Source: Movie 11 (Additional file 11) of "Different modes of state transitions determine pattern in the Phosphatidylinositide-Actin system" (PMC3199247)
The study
The authors depolymerize actin in Dictyostelium discoideum cells with latrunculin A and use live fluorescence microscopy to follow how patterns of actin and of the PIP3-degrading phosphatase PTEN form at the cell surface attached to the substrate.

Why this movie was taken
It looks at membrane-associated PTEN on a much shorter time scale than the other recordings. A single cell expressing GFP-PTEN (PTEN-null background) was incubated with 2 µM latrunculin A, at which actin is not completely depolymerized. It was imaged, apparently by TIRF microscopy, which highlights fluorescence close to the substrate-attached surface. Images were taken every 10 ms; each movie frame is an average of about 50 ms (five images). Both panels show the same GFP-PTEN signal: left, 8-bit gray scale; right, the same data in a "fire" lookup table, with intensity color-coded. No actin channel is shown. The printed clock, in seconds, runs from 0 to about 20.5. A scale bar is drawn at lower right; its length is not stated (about 10 µm from the pixel size).

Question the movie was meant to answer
How is GFP-PTEN distributed over the substrate-attached membrane at short time scales, and does this distribution change over time?

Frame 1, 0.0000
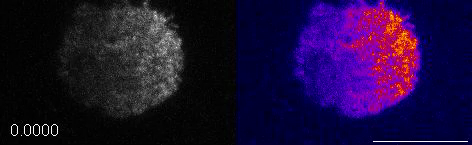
The cell controls the lipid PIP3 in its plasma membrane through two opposing enzymes: PI3-kinase makes it from PI(4,5)P2, and PTEN removes the 3-phosphate to regenerate PI(4,5)P2. In other work on *Dictyostelium*, PTEN binds the membrane through its PIP2-binding N-terminus, stays for well under a second to a few seconds, then returns to the cytosol. Membrane regions tend to be either PTEN-rich or PIP3-rich, and PIP3-rich regions often recruit actin. Here latrunculin A sequesters actin monomers, but at 2 µM some filaments should survive. GFP-PTEN is the cell's only PTEN, so its signal reports where the phosphatase sits on the attached membrane and whether that pattern shifts over seconds.

The cell is rounded and has no broad pseudopod, as expected with weakened actin, though fine projections persist along part of its edge. Its membrane is already polarized: PTEN is concentrated along one flank and falls off gradually across the cell to a depleted opposite side. The PTEN-rich region is uneven, with small dense clusters, although photon noise in a 50 ms average probably exaggerates the grain. The depleted side is probably richer in PIP3, but no PIP3 marker is shown, and looser attachment there could also dim the TIRF signal.

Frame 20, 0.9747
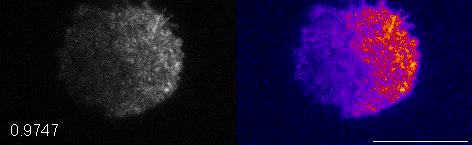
The cell holds its PTEN polarity through this second while the fine distribution inside the PTEN-rich territory keeps rearranging. The same flank stays rich and the opposite side stays depleted, with no front advancing between them. Dense clusters change shape and position within tenths of a second. Much of that flicker is probably photon noise, but one concentration near the projections stays recognizable throughout, so some of the patchiness is real. Compact dense spots now also stand out on the lower part of the rich flank; they are too recent to call a lasting redistribution.

In other work, membrane-bound PTEN diffuses and exchanges with the cytosol on about this time scale. The territory therefore probably outlasts many of its individual molecules, kept by continued binding where PIP2 is plentiful and PIP3 is kept low. The cell's outline and projections barely move, so the local changes do not require the cell to shift its attached area.

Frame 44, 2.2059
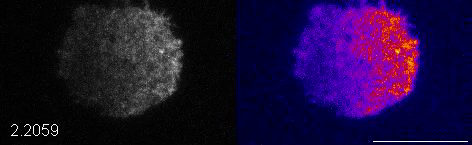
The cell keeps its PTEN polarity, but the dense clusters within the rich territory are short-lived. The compact spots low on the rich flank fade within a few tenths of a second, so they were not the start of a lasting redistribution. The concentration near the projections, recognizable through the first second, also loses its distinct shape by about 2 s, while other bright points appear nearer the middle of that flank. I see no cluster travelling from one place to the other. Local loss and gain of membrane-bound PTEN, or diffusion too fast to follow, would explain this better than transport of stable assemblies, though noise still contributes.

The inner part of the territory looks slightly dimmer and more broken up, but this is within its flicker. The depleted side gains signal very slightly, by roughly a tenth since the start. General bleaching would lower it, so PTEN binding there may be rising a little, although this is too small and early to call a change in the pattern. The gradient clearly outlasts its clusters, probably because the underlying difference in PTEN binding across the membrane changes more slowly.

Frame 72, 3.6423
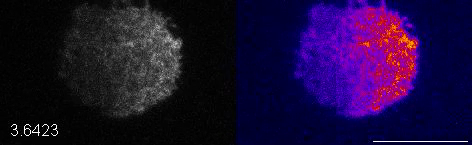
The cell now assembles a small PTEN-dense patch that lasts longer than the surrounding flicker. It lies at the inner margin of the rich territory, where PTEN begins to fall off toward the depleted side. The patch is only a hint at about 2.9 s, stands out by 3.2 s and stays in nearly the same place through 3.6 s, changing shape. Photon noise should not repeat at one site for half a second, so PTEN is probably binding there more often or being held longer, perhaps on a local patch of PIP2. A docked vesicle or membrane pressed closer to the substrate could look similar.

The flank beside the projections, densest at the start, is meanwhile losing PTEN: its signal is now about a quarter lower, while the inner territory is nearly unchanged and the depleted side has gained slightly. General bleaching would not pick out one sector, so PTEN is probably binding less there, or that membrane is lifting from the substrate. The patch does not seed a wider advance. PTEN is dense again at the edge just below the projections, which suggests that some sites are favoured repeatedly.

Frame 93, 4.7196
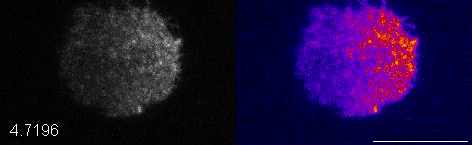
The cell disperses the PTEN patch at the inner margin: it is still distinct at 3.8 s but has lost its shape by about 4.1 s, giving it a lifetime of somewhat under a second. A neighbouring concentration deeper in the rich territory strengthens as the patch fades, is most prominent at about 4.2 s and is still a compact cluster at 4.7 s. It lies more than a micrometre away and brightens in place; I see no moving spot between the two, although some exchange of molecules cannot be excluded. PTEN molecules probably left the first patch by unbinding or diffusing away once local retention weakened, though a vesicle or close-contact site moving out of the TIRF field remains possible.

PTEN signal then becomes sharply concentrated at the lower edge of the rich flank. A faint point there at about 4.4–4.5 s becomes a compact bright spot by 4.7 s. The margin just beside it is drawing in, leaving a small step in the outline, so a membrane fold or projection pressed to the substrate is a strong alternative to a new binding site.

The depleted side holds its level over this second, and the broad polarity persists.

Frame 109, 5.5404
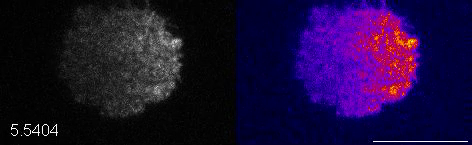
The cell keeps concentrating PTEN at one favoured site on its rich flank and begins to build a second. At the edge just below the projections, PTEN stays dense from about 5.0 s to the end, changing shape, so the recurrence suspected earlier now looks like real, repeated retention. Locally plentiful PIP2 could explain this, but so could the base of a projection, where folded membrane packs more PTEN into the TIRF field. The cluster deeper in the territory lasts until about 5.2 s, over a second in all, before it weakens.

Lower on the same flank, PTEN gathers in a loose group at about 5.3–5.4 s and forms a compact cluster by 5.5 s; its persistence is still untested. The sharp point at the lower edge is gone by 4.9 s. Only weaker, broader signal returns nearby, which argues against a stable binding site or lasting fold.

The depleted side gains PTEN signal in this interval and is now roughly a third above its starting level, while the flank beside the projections has lost about a third of its signal. The cell stays polarized, but the contrast across it is falling, probably because PTEN binding is shifting from the rich flank toward the poor side.

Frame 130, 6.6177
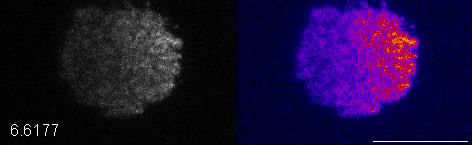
The cell keeps holding PTEN at the favoured site below the projections, and PTEN also stays raised for about a second in the second area, lower on the same flank. The compact cluster there loosens after 5.7 s, but the neighbourhood remains enriched in shifting clumps until about 6.5 s before its signal drops by about a third. It therefore outlasts the earlier short-lived spots without becoming a fixed assembly.

At the favoured site, the compact edge spot weakens around 5.9 s, but PTEN is dense there again by 6.05 s and, from about 6.25 s, forms a broader, irregular concentration reaching inward from the edge. Repeated refilling of one neighbourhood suggests that the membrane there retains PTEN better while the molecules themselves probably turn over. The inward spread weakens the idea that a projection base alone makes the signal, although folded or closely attached membrane could still contribute.

PTEN does not keep thinning in the inner territory, so the sparseness noted earlier was probably flicker. The flank beside the projections goes on losing PTEN. The depleted side, still about 30% above its starting level, gains no more here. The polarity holds, with a weaker contrast than at the start.

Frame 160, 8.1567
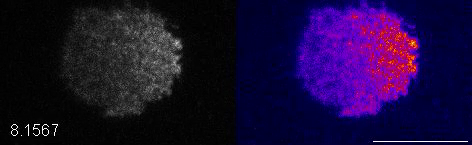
The cell lets the inward-reaching PTEN concentration below the projections disperse while retaining PTEN along the outer edge. The concentration is still dense at 6.9 s, is breaking into smaller pieces by 7.1–7.4 s, and from 7.6 s is hard to tell from the scattered bright points around it. It therefore lasted about a second, like the earlier inner-margin patch, which fits a temporary rise in local PTEN binding rather than a stable assembly. Low on the same flank, another compact cluster forms at about 6.8 s and fades after 7.2 s.

By 7.9–8.2 s, the strongest signal lies in small, separate lobes along the scalloped edge of the rich flank. Their repeated brightness at the edge brings folded or closely attached membrane back as a contributor, probably alongside good PTEN binding there; membrane shape and binding cannot be separated without a membrane marker.

The depleted side continues its slow gain and is now about 40% above its starting level, while the flank beside the projections has lost about two fifths of its signal. The cell therefore remains polarized, but its gradient is flattening over seconds beneath the faster local patterns.

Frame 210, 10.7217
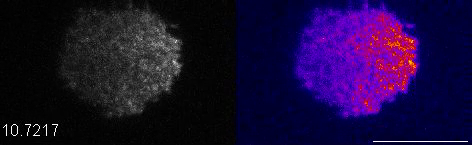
The cell keeps its PTEN polarity for another 2.5 s while the rich flank goes on reshuffling its local concentrations. The edge lobe just below the projections is distinct at 8.6 s and weaker by 9.0 s. The neighbouring lobes, across a small notch, then brighten from about 9.4 s and are among the densest sites at 10.3 and 10.7 s. PTEN thus returns to a stretch of lobed edge rather than to one fixed point, probably because folded membrane or steady PIP2 there lets new molecules replace those that leave.

Just inside this edge, well within the rich territory, PTEN gathers at about 9.3 s and stays dense, shifting slightly, to about 10.2 s. At the inner margin, the site of the first patch is only modestly raised, at about 8.2–9.2 s.

The lower flank begins to draw its margin inward, so some of its dimming probably reflects loss of attached membrane. Near the cell's lower margin, PTEN becomes denser by 10.7 s, too recently to count as spreading of the territory. The depleted side, now clearly above its starting level, pauses in its gain, so the flattening of the gradient nearly stops here.

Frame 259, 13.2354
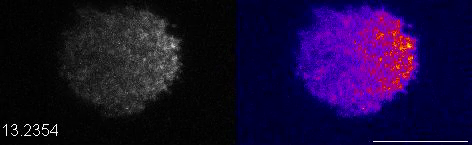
The cell keeps its PTEN polarity, and the late gain near its lower margin proves temporary. PTEN there has thinned by 11.1 s and is close to its surroundings by 11.5 s, so the rich territory did not spread that way. Local binding probably rose briefly and fell back, as in the earlier patches.

PTEN keeps returning to the scalloped edge below the projections: it is dense there at 11.1–12.0 s, less distinct at 12.4–12.8 s, and compact again at 13.2 s. A favoured stretch of edge that repeatedly captures new molecules would explain this, although changes in membrane folding or closeness to the substrate could also make it brighten and dim. On the lower flank, the margin continues to draw in and leaves a thin PTEN-bearing projection from about 11 s, probably a retraction fibre still held to the substrate.

Small points at the inner margin around 12.4 s do not grow into a patch. The depleted side stays nearly level until about 12.5 s and then rises again. Away from the margin, the rich half is now about 2.3 times as bright as the poor half, against 3 times at the start. The orientation survives many rounds of local gain and loss, but the gradient beneath them is weakening.

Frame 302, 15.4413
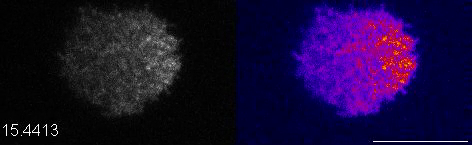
The cell keeps its PTEN polarity while dense binding shifts between the edge and the interior of the rich flank. PTEN still marks the favoured edge below the projections at 13.6 s, with another small concentration lower on the flank that is fading by 14.0 s. The edge site is distinct again at 14.4 s, but by 15.1 s PTEN is spread more evenly through the territory. At 15.4 s the strongest signal lies in several clumps set in from the edge, with dimmer gaps between them. The favoured edge is therefore not always the densest site, and binding inside the territory, away from folded margin membrane, can match it.

PTEN is also slightly raised in a faint, broken tongue reaching from the rich flank toward mid-cell at 15.1 and 15.4 s. The tongue is barely above flicker, but the far side is now more than half again as bright as at the start, so the poor membrane really has gained PTEN signal. This gain is broad, with no sharp boundary crossing the cell. Binding from the cytosol across a wide area probably explains it better than an advancing front, although closer attachment there could also contribute.

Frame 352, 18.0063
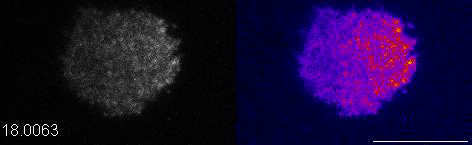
The cell keeps its PTEN polarity, and the faint tongue toward mid-cell proves temporary: it has lost its shape by 15.9 s. Small points rise near the inner margin at 16.3 s and again later, but at differing positions and without joining into a front. This fits brief binding or diffusion at a soft boundary better than a moving PTEN wave.

Inside the rich flank, the clumps set in from the edge loosen by about 16.3 s, and PTEN becomes more scattered. The formerly favoured lobe just below the projections stays dim through this interval. The neighbouring lobe, across the deepening notch, is instead the densest edge site at about 17–18 s. PTEN capture at the edge therefore changes lobes, and membrane drawing away from the substrate may be weakening the first one.

The outer edge is more deeply notched, and the thin projection on the lower flank and the one near the top of the flank remain as small PTEN-bearing points just beyond it. They are probably fibres left attached as the margin pulls in, which supports a contribution from membrane shape at this edge. The far side remains the PTEN-poorer one but keeps the gain it has made since the start.

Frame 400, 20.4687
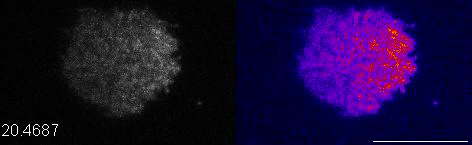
The cell ends the recording still polarized, but with a much flatter PTEN gradient. PTEN is concentrated in and just inside the edge lobes at 18.4 s, is more scattered through the flank at 19.2–20.1 s, and by 20.5 s is densest in clumps slightly set in from the edge, nearer the upper projections. The depleted side gains no compact patch, yet its central part is now about 75% brighter than at the start, while the rich flank has dimmed, most strongly at its retracting margin. Inside the margins, total PTEN signal is almost unchanged. Bleaching would not produce this pattern, so PTEN has probably unbound on one side and bound on the other, perhaps because the PIP2/PIP3 asymmetry is weakening. Neither lipid was imaged, so this remains an inference.

A small isolated point on the substrate, about 3–4 µm beyond the rich flank, brightens abruptly from one frame to the next at about 18.9 s and stays fixed to the end, varying in brightness. A much fainter mark was present at the same spot during much of the first 13 s. It is therefore probably a particle or membrane remnant already on the glass, though a projection tip touching down there cannot be excluded.

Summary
PTEN binds PIP2-containing membrane, removes PIP3's 3-phosphate and returns to the cytosol, so a cell can hold a PTEN pattern while its molecules turn over. This rounded, latrunculin-treated cell was already polarized at 0 s, with one flank PTEN-rich, the opposite side PTEN-poor and a graded boundary between them. It was still polarized at 20.5 s, but the gradient had flattened: away from the margins, the rich half went from 3 times to about 2 times the brightness of the poor half. The centre of the poor side gained about 75%, the flank beside the upper projections lost more than half, and the gradient's axis tilted by roughly 15–20° away from that flank. Interior signal as a whole fell by only about 3%, so bleaching cannot explain this. PTEN probably left one side and bound the other, without a sharp travelling front. Within the rich flank, PTEN regrouped much faster: a patch at the inner margin formed at about 3.2 s and had gone by about 4.1 s, and an inward-reaching concentration seen from 6.25 s had dispersed by 7.6 s. PTEN often returned to the lobed edge below the projections, first mainly to one lobe (5.0–6.6 and 11.1–13.2 s) and later to its neighbour (about 17–18 s), while the margin drew in and became notched.

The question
The movie answers this well for the pattern and its changes. GFP-PTEN is unevenly distributed over the attached membrane, as a cell-wide gradient with finer, irregular clusters on the rich flank; the frames at 0, 6.6, 13.2 and 20.5 s all show this. The distribution changes on two time scales. Fine clusters usually fade within a second or so; the patch at 3.2–3.6 s is a clear example. The gradient itself softens and tilts over the 20 s, best seen by comparing the first and last seconds. How much of the finest flicker is molecular is unclear, because photon noise is strong in 50 ms averages. The movie cannot show why PTEN is patterned, since neither lipids, actin nor a membrane marker were imaged.

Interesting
1. The poor side gains PTEN signal while the rich flank loses it. In other latrunculin-treated cells, PTEN stays on the membrane for about 4.6 s where PIP3 is low and 1.7 s where it is high (PMC6203803), so a change in lipids could redistribute PTEN through the cytosol within 20 s. In another cell of this study at the same latrunculin dose, the PTEN-rich territory turns around the attached surface over minutes, so this movie may catch part of such a turn. I am confident of the change, less of its cause; closer attachment on one side and detachment on the other could contribute. PIP2 or PIP3 sensors with a membrane dye would separate these.

2. Temporary patches last from roughly half a second to somewhat over a second without visibly travelling. They could reflect brief local retention of PTEN. My confidence is moderate for the clearest few and low for the rest. Correlation analysis against fixed cells or a uniform membrane marker would set the noise level, and single-molecule tracking would measure dwell times.

3. The rich flank's margin draws in and becomes notched, leaving a thin projection from about 11 s, and dense PTEN moves between edge lobes. Local detachment could leave retraction fibres. I am fairly confident of the shape change. The isolated point that brightens at about 18.9 s is less clear, because a faint mark was already at that spot. Interference reflection or lattice light-sheet imaging, with an actin marker, would show whether any shaft joins it to the cell and whether residual actin supports the fibres.

